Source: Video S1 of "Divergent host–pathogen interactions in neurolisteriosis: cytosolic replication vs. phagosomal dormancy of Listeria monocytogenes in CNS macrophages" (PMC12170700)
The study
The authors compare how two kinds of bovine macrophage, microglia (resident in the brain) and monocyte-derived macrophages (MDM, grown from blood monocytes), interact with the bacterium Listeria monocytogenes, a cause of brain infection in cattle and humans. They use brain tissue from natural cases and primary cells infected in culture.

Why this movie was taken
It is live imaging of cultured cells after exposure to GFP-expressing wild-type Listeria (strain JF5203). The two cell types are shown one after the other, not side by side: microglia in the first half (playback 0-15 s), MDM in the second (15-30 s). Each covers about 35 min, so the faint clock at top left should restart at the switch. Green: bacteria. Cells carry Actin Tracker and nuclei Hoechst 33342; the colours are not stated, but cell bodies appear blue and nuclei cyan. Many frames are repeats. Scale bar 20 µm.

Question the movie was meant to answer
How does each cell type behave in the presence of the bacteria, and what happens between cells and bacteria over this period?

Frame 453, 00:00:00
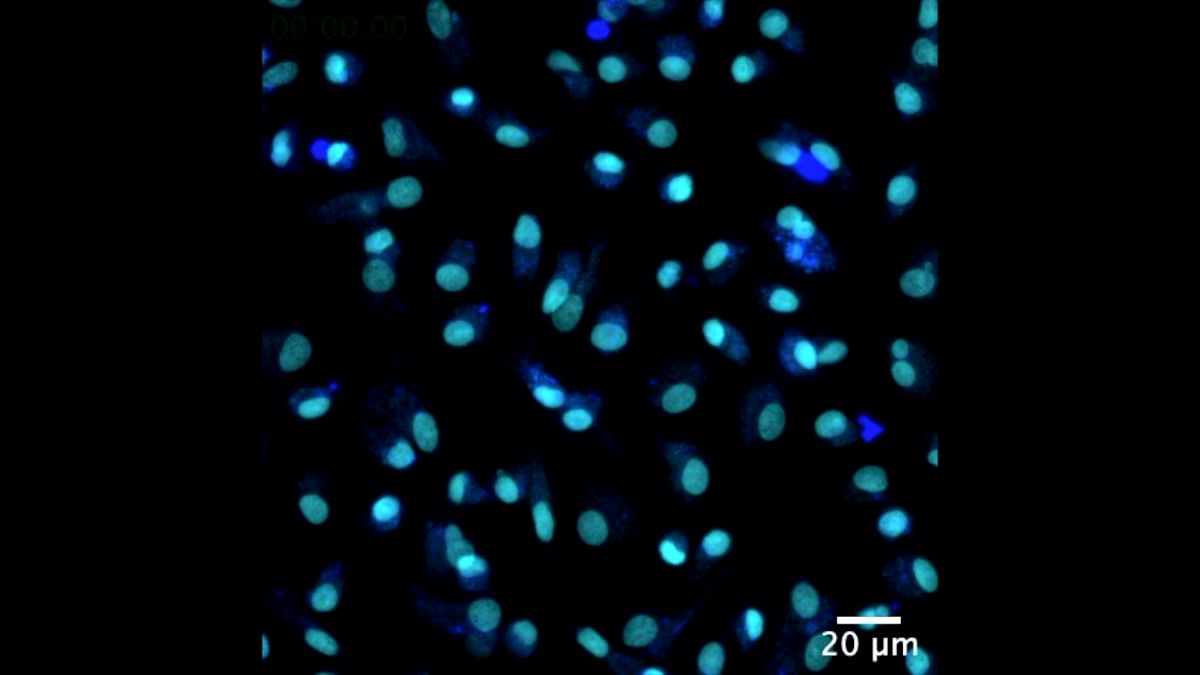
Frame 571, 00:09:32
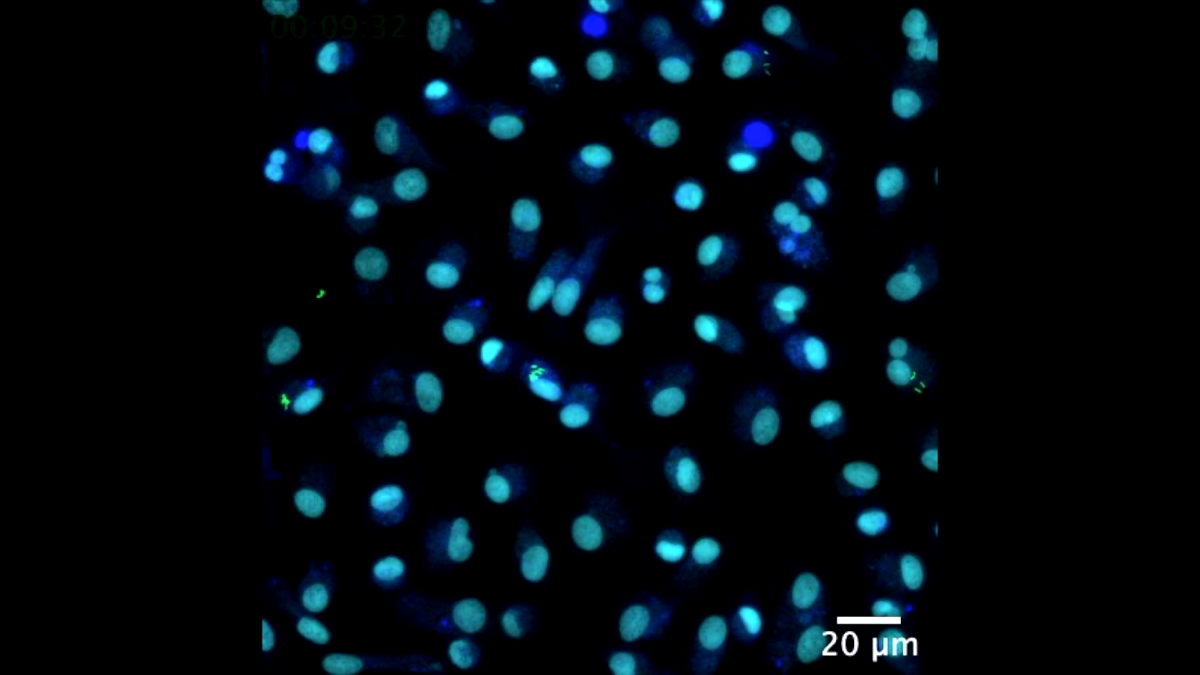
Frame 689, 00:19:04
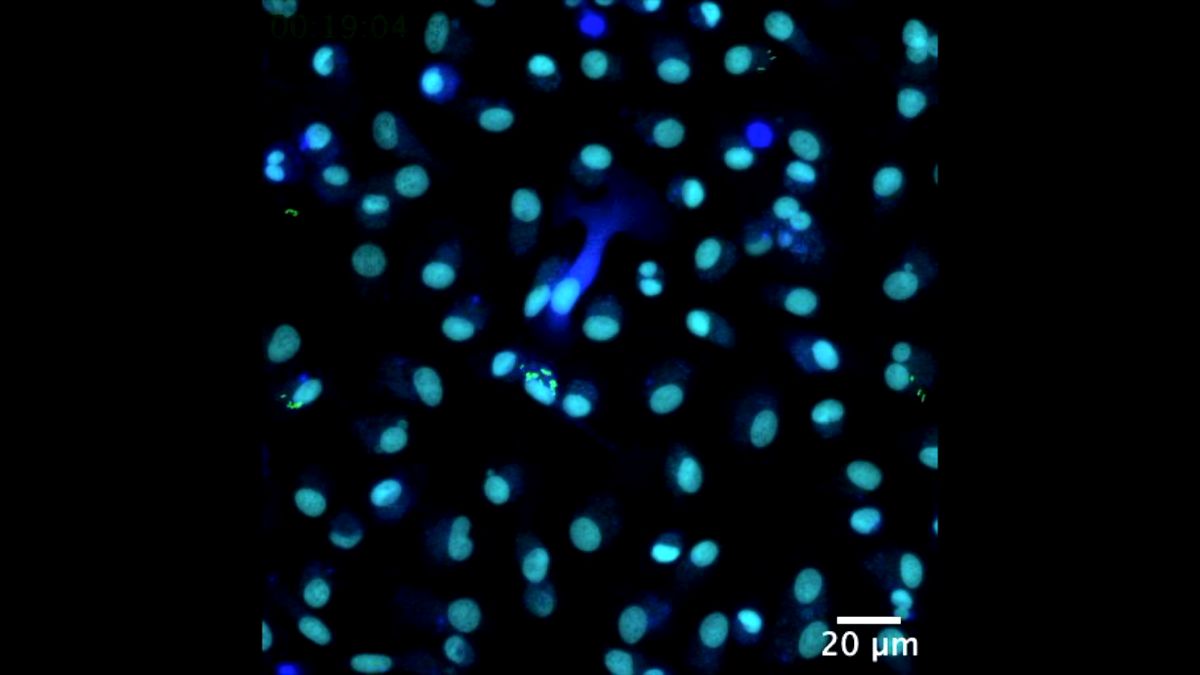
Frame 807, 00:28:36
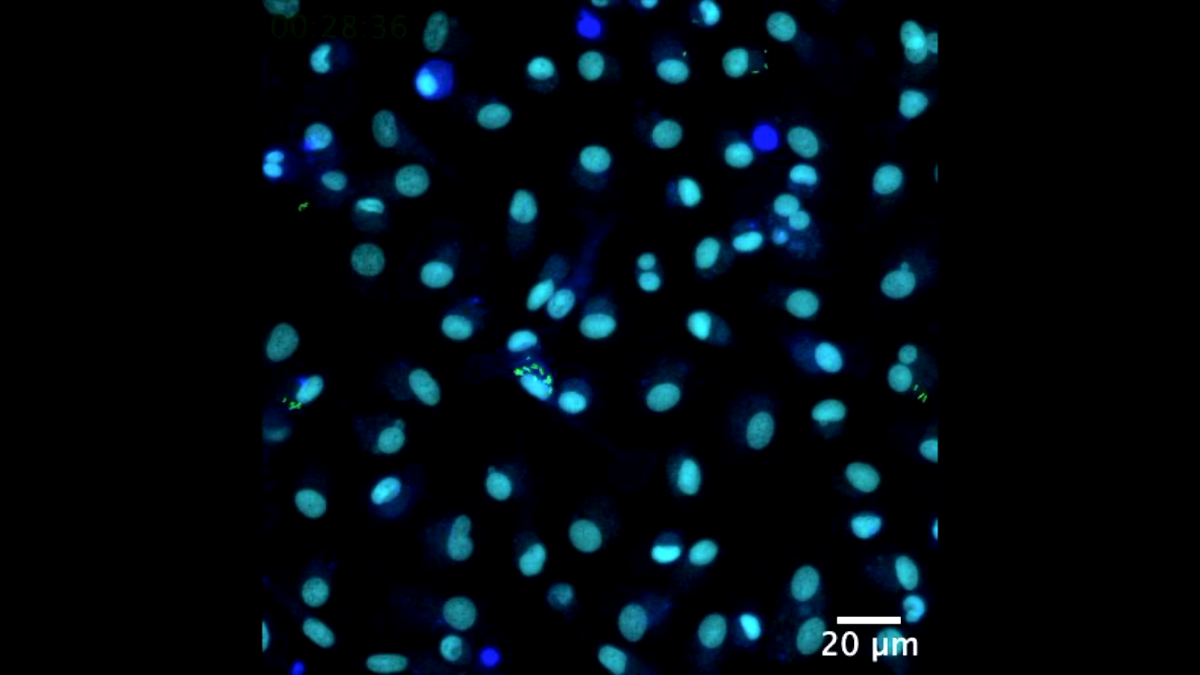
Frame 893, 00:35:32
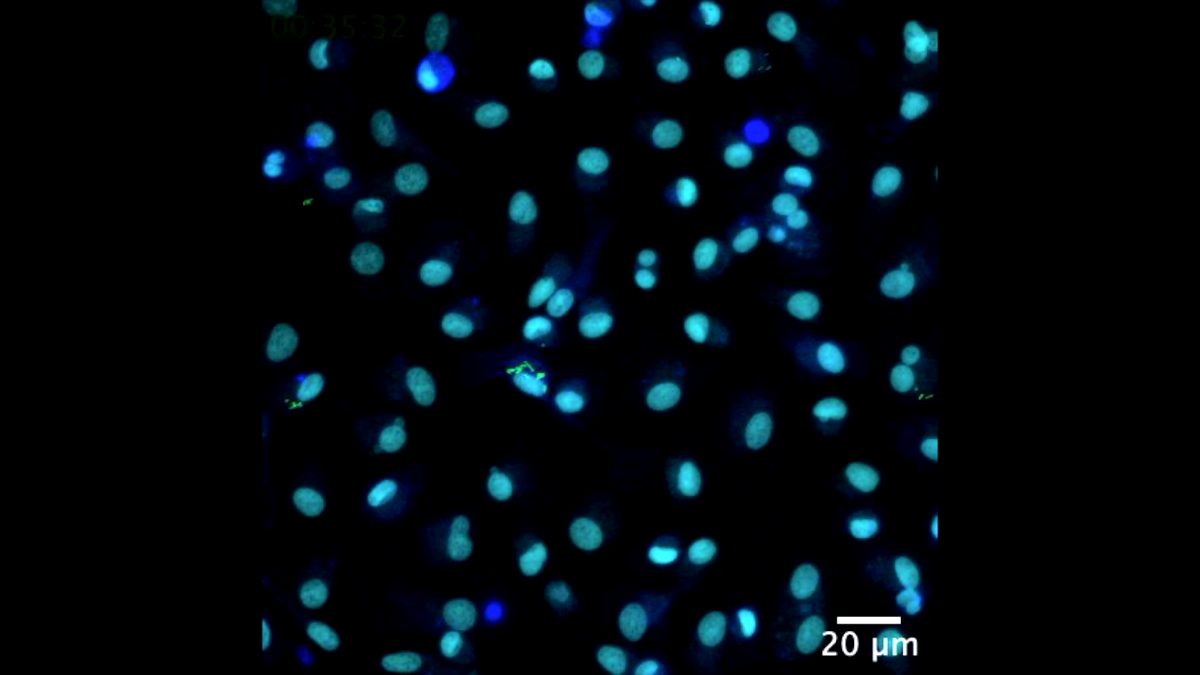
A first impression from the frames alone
A bacteria-free MDM gains Actin Tracker signal for about 12 minutes, then loses it almost at once while its parallel neighbour is spared. Seen: from about 10-12 min the body and a broad fan brighten together. By 22:32 (frame 740) the fan has drawn into a thicker lobe. By 24:16 almost all of its signal is gone, leaving a faint stalk and a smaller, mottled nucleus. An elongated cell lying side by side with it, and the infected host nearby, do not follow. Known: gasdermin pores and listeriolysin O can permeabilise macrophages. Inference: slow dye gain followed by abrupt loss fits a leaky membrane that then ruptures. The single-cell selectivity is the odd part, because uniform light damage or bath toxin should affect more cells, although unequal sensitivity could explain it.

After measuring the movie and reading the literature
One macrophage slowly brightens, then bursts and empties
In a culture with Listeria, 1 of about 80 followed macrophages slowly filled with dye for about 14 minutes and then lost most of it within two minutes while its nucleus shrank, which looks like one cell bursting, although no test of the membrane or of the cause was made.

One of 81 tracked monocyte-derived macrophages (MDM) probably dies by lysis in this movie. Rupture and its cause are not directly tested: there is no impermeant dye, z-stack, or uninfected, low-light or mutant movie.

What is seen is clear. An elongated, dim cell lies beside a parallel neighbour, about 30 µm from a heavily infected MDM. From about 8 min its actin-dye signal climbs through body and fan together until 21.7 min, about 10-fold in a box over fan and stalk. The fan gathers into swollen lobes, and 86% of the signal goes in two 52-s steps. The body empties first, the right lobe next, and a small knob last, still brightening until then. A faint stalk stays, and the nucleus shrinks to 0.68 of its area, below all 50 neighbours followed (lowest 0.76). Some shrinkage came before the main loss, and the reported mottling did not show in texture measurements.

Draining of soluble contents from a ruptured cell fits best. That a leak caused the slow gain is less secure. A second MDM brightens steadily and never empties in the movie. The dying cell also reshapes its fan just before the loss, and its gain lasts about 14 min; in published pyroptosis movement stops at permeabilisation and protein loss begins 4-5 min later. No halo of released dye was caught.

No bacteria are visible in the cell at any time point. Pasting the host's bacteria into it recovered 47 of 47, 117 of 119 and 98 of 147 pixels, so bright in-plane bacteria would have been found. Dim, quenched or out-of-plane ones would not, and the paper's Fig 3d shows quenched GFP in MDM at 6 h. 'Bacteria-free' should read 'without visible bacteria'.

The cause could be pyroptosis, toxin on a bystander, light stress or ordinary culture death. Single-cell selectivity does not separate these, since background death also strikes one cell at a time.

Text searches found no mention of host-cell lysis in the paper; Figs 2-6 and S9 show no such event. The nearest opened work, PMC5682879, already describes staged permeability and lysis in single macrophages, and PMC6294780 the condensing nucleus. What is left as new is a slow actin-dye rise before loss, in one cell, without controls: a real event, and a lead rather than a finding.

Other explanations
Rivals 1-4 are causes of a lytic death and overlap; none is tested.

1. Pyroptosis (about 25%). For: swelling, sudden loss, condensing nucleus. Against: continued reshaping and long gain (above); no visible bacterium; no caspase or gasdermin reading.

2. Listeriolysin or other toxin on a sensitive bystander (about 10%). For: infected host about 30 µm away, with a process near this cell early on. Against: the infected host and adjacent cells stay intact; no mutant movie.

3. Light or dye toxicity, or ordinary death in culture (about 40%). For: 1 of 81 cells, already dim at the start; bright anucleate bodies already present at frame 453. Against: nothing decisive; no control movie.

4. Hidden or quenched bacteria inside (about 20%, overlaps with 1). For: Fig 3d shows bacteria in MDM with quenched or lost GFP in acidic compartments at 6 h; single displayed plane. Against: spike-in shows bright bacteria would be found.

Non-lytic rivals:
5. Contraction or actin change in a living cell (about 12%). For: second MDM brightens while rounding; fan reshapes before the loss. Against: the gain occurs while the fan is still spread and the integrated signal rises about 10-fold; the loss comes with a shrinking, nearly stationary nucleus.

6. Focus, detachment, bleaching or display scaling (about 5%). Against: nucleus and stalk remain in place, neighbours show no step. A local z-shift of the thin fan alone is not fully excluded.

7. Uptake of a blue particle (under 3%). It passes the tip at frames 485-529 but moves away before the gain.

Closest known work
Nearest opened: PMC5682879. Single mouse macrophages in pyroptosis: impermeant dye enters, movement stops, the cell swells, cytosolic tdTomato loss begins 4-5 min later. Same: staged change and loss of cell contents in one cell. Differs: defined trigger, membrane dye; here the gain is longer, the cell still reshapes late, and there is no membrane test.

PMC6294780 (opened): swelling, sudden rupture, nuclear rounding and condensation around rupture. Same: shrinking, rounder nucleus. Differs: toxin-triggered, Sytox readout.

PMC10478088 (opened by keyword): live imaging of Listeria in macrophages; passages retrieved concern bacterial fate; no bystander lysis found in them.

Abstracts only: PMC10611922 (organelles stay in pyroptotic corpses), PMC8046764 (Listeria-induced macrophage pyroptosis), PMC6815039 (live imaging of macrophage lysis by corynebacteria).

Left as new: only the roughly 14-min actin-dye rise before loss, in one MDM without visible bacteria. Not found in 8 title-and-abstract searches, which is weak evidence of absence.

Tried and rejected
Watershed segmentation merged the nucleus with the bright stalk; replaced by a local threshold at 0.6 of nuclear intensity. Disk census falsely flagged the parallel neighbour. Particle uptake rejected. Released-dye halo: not found. Nuclear mottling: not found. My earlier view that several microglia gain signal as they round is withdrawn: the rounding cell at upper left falls from 452k to 326k before partial recovery to 385k, and the others change modestly. My earlier view that GFP quenching is too slow to matter is withdrawn after Fig 3d. Searches for actin-dye gain in dying cells found nothing relevant.

